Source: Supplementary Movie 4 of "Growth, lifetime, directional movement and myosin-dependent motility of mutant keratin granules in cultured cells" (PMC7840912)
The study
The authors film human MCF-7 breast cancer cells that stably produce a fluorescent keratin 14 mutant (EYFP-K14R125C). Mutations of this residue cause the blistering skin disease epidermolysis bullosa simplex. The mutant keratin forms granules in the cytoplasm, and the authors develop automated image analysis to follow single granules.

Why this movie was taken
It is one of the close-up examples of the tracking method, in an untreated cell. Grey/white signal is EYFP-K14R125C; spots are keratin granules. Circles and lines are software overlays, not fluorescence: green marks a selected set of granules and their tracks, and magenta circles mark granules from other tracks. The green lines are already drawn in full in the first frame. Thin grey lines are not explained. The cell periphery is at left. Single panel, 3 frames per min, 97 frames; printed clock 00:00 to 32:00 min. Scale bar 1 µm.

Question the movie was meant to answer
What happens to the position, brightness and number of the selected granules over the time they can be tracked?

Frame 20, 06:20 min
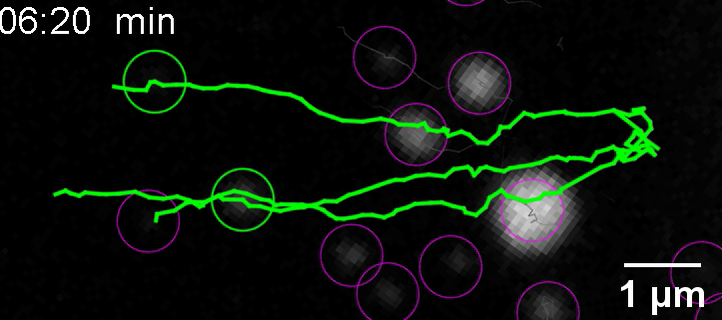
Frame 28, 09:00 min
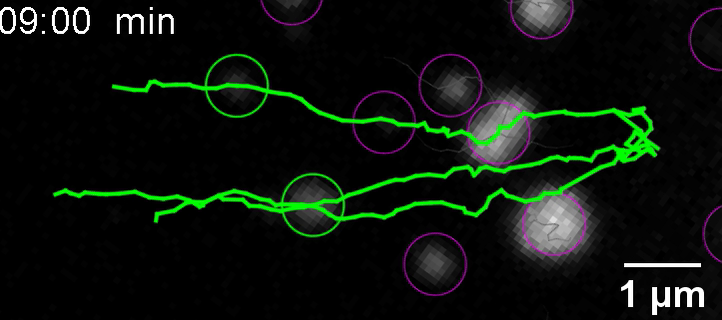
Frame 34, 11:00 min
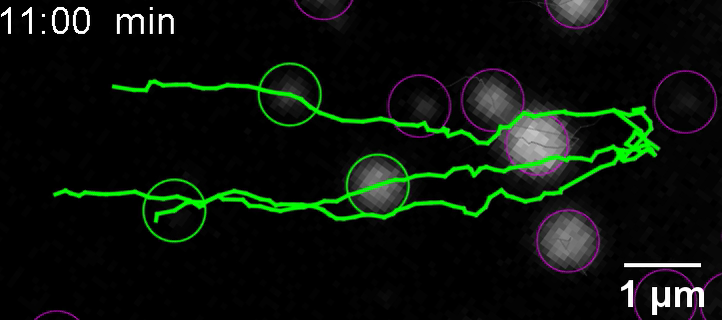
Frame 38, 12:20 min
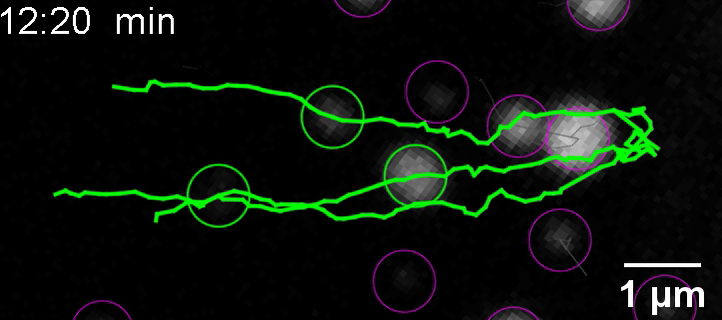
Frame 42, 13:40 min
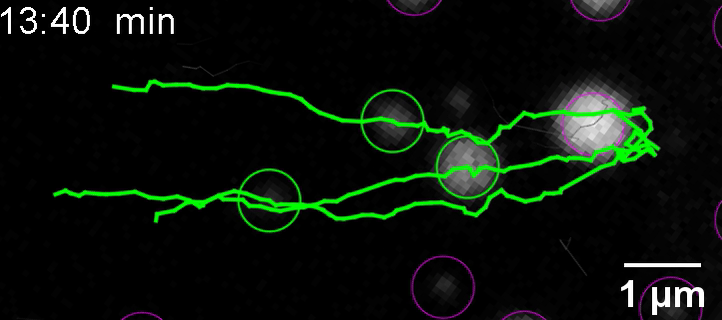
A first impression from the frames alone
The largest granules dissolve while much smaller neighbours grow, opposite to simple coarsening. Seen: three large fusion products lose nearly all signal (about 06:40–13:00, 15:20–22:40 and 26:20–32:00), each starting minutes after fusing, while smaller granules within a few µm keep gaining signal. Established: passive coarsening lets large bodies grow at the expense of small ones. Inference: the reversal points to active, local control, such as phosphorylation that acts above a size, age or position threshold, or fusion itself changing the granule. The large granule formed at 29:20–30:40 still gains by 32:00, so size alone is not immediately sufficient.

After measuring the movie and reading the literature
Keratin granules dissolve by place, not by size
In these cells the biggest mutant-keratin granules vanish while smaller neighbours grow mainly because the biggest have reached the inner zone where granules dissolve; at the same depth, big and small neighbours are about equally likely to be the one that shrinks.

What cannot be tested comes first: these movies hold no chemical perturbation of kinases or phosphatases and no phospho-keratin stain, so the cause of dissolution stays open.

The sight itself is real. Three of three large fusion products fade to almost nothing in Movie 4 and narrow as they fade, so they shrink and do not merely leave focus. Five of five smaller granules measured at the same times gain signal, so this is not bleaching. All five lie further out than the granule that is fading.

The suggested meaning mixes size with place. Granules are born at the edge and grow as they are carried inward, so the largest are also the oldest and deepest. I separated these by comparing neighbours within 2.5 µm. At matched depth in Movie 1, the bigger one shrank while the smaller grew in 21 of 394 pairs, and the reverse held in 24. When the bigger was deeper the count was 261 to 16 (of 1,104); when it was shallower the direction flipped, 7 to 41 (of 221). A second cell, Movie 7 before drug, gave 5 to 8 (of 89), 32 to 4 (of 217) and 0 to 14 (of 70). In Movie 1 the chance of losing half the volume in four minutes rose from zero well outside the local front to about one in three at it.

Fusion is not required. Movie 3's never-fused granule dissolves at the inner end of its path, and 75 of 295 dissolutions in Movie 1 had no detected fusion.

Some measurements went the other way. By distance from the edge alone, large granules shrink more often in both cells and grow more slowly. The lower risk of large granules at matched front distance may be biased, because the front is drawn from mostly large granules; with edge depth the size effect is nil. Recent fusion keeps a modest association with dissolution in every model, which could be real or due to rounding and segmentation.

The source paper already reports the core: growth outside, shrinkage only inside, fast dissolution of never-fused granules, and a transition zone. The nearest other paper opened, a K14 R125P model, likewise has particles disassembling as they move inward. What I add is the separation of size from position, counted in two cells.

Verdict: a true observation with an ordinary, published explanation. Position as the main determinant in these two cells: about 88%.

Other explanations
Size threshold (about 7%): against, 26 vs 32 pairs at matched depth over two cells. For, the edge-depth tables. Not fully excluded.
Fusion as a requirement: against, Movie 3's solo granule and 75 of 295 dissolutions without detected fusion. Fusion as a modest promoter stays open (about 25% real): all three comparisons lean that way. Shrinking is commoner just after fusion at most matched depths and sizes; log-odds 0.46 (0.04-0.79) under 2 min and 0.45 (0.05-0.89) at 2-5 min; 0.54 (0.18-0.90) under 5 min. Raw fractions at the front are close (0.36 vs 0.32). Rounding of a doublet and segmentation can mimic it, and the paper's longer lifetime of fusing granules does not suggest a strong trigger.
Age clock (about 4%): no added effect (-0.06, -0.30 to 0.19 per 5 min); in the simpler window model without the front, age did matter (0.98 with depth 1.01).
Focus loss (about 2%): width shrinks with brightness; recordings are multi-plane projections.
Bleaching: below 1%, neighbours brighten.
Passive coarsening as the rule being violated: at 0-3 µm depth almost no granule of any size shrinks (0-0.04), so coarsening is not what governs the outer belt.
Phosphorylation or another local activity: untested.

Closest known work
PMC7840912 (source, opened): same granules, same zonal growth and shrinkage; it does not separate size from position or discuss coarsening.
PMC7177522 (opened): model of K14 R125P; particles disassemble into the soluble pool as they move toward the nucleus; cites p38 MAPK as major regulator of aggregate formation and disappearance. It models concentrations, not individual granule sizes.
PMC4379186 (not opened, search result only): keratin turnover and transport models.
PMC12107180 (not opened, search result only): dissolution of P-granule protein condensates by MEX-5, a regulated-dissolution analogue.
Earlier EYFP-K14R125C papers (refs 9, 10 of the source) were not found in the open collection; one id tried was unavailable.
Left as new: only the size-against-position separation, a small analytical addition.

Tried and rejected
Depth from the outermost granules alone made size look important; neighbour pairs and a local front were used to separate the two. Pairs of time windows were not independent, so unique track pairs were counted and the test was repeated in a second cell. The first fusion comparison gave large effects (0.77 vs 0.16 at one depth) but began right after contact, when a doublet rounds up and loses area; a loss-of-half criterion left a small effect. Aperture tracking jumped to neighbours after granules vanished; replaced by fits. Movie 7 after blebbistatin shows the same trend but was not counted, because the cell spreads.

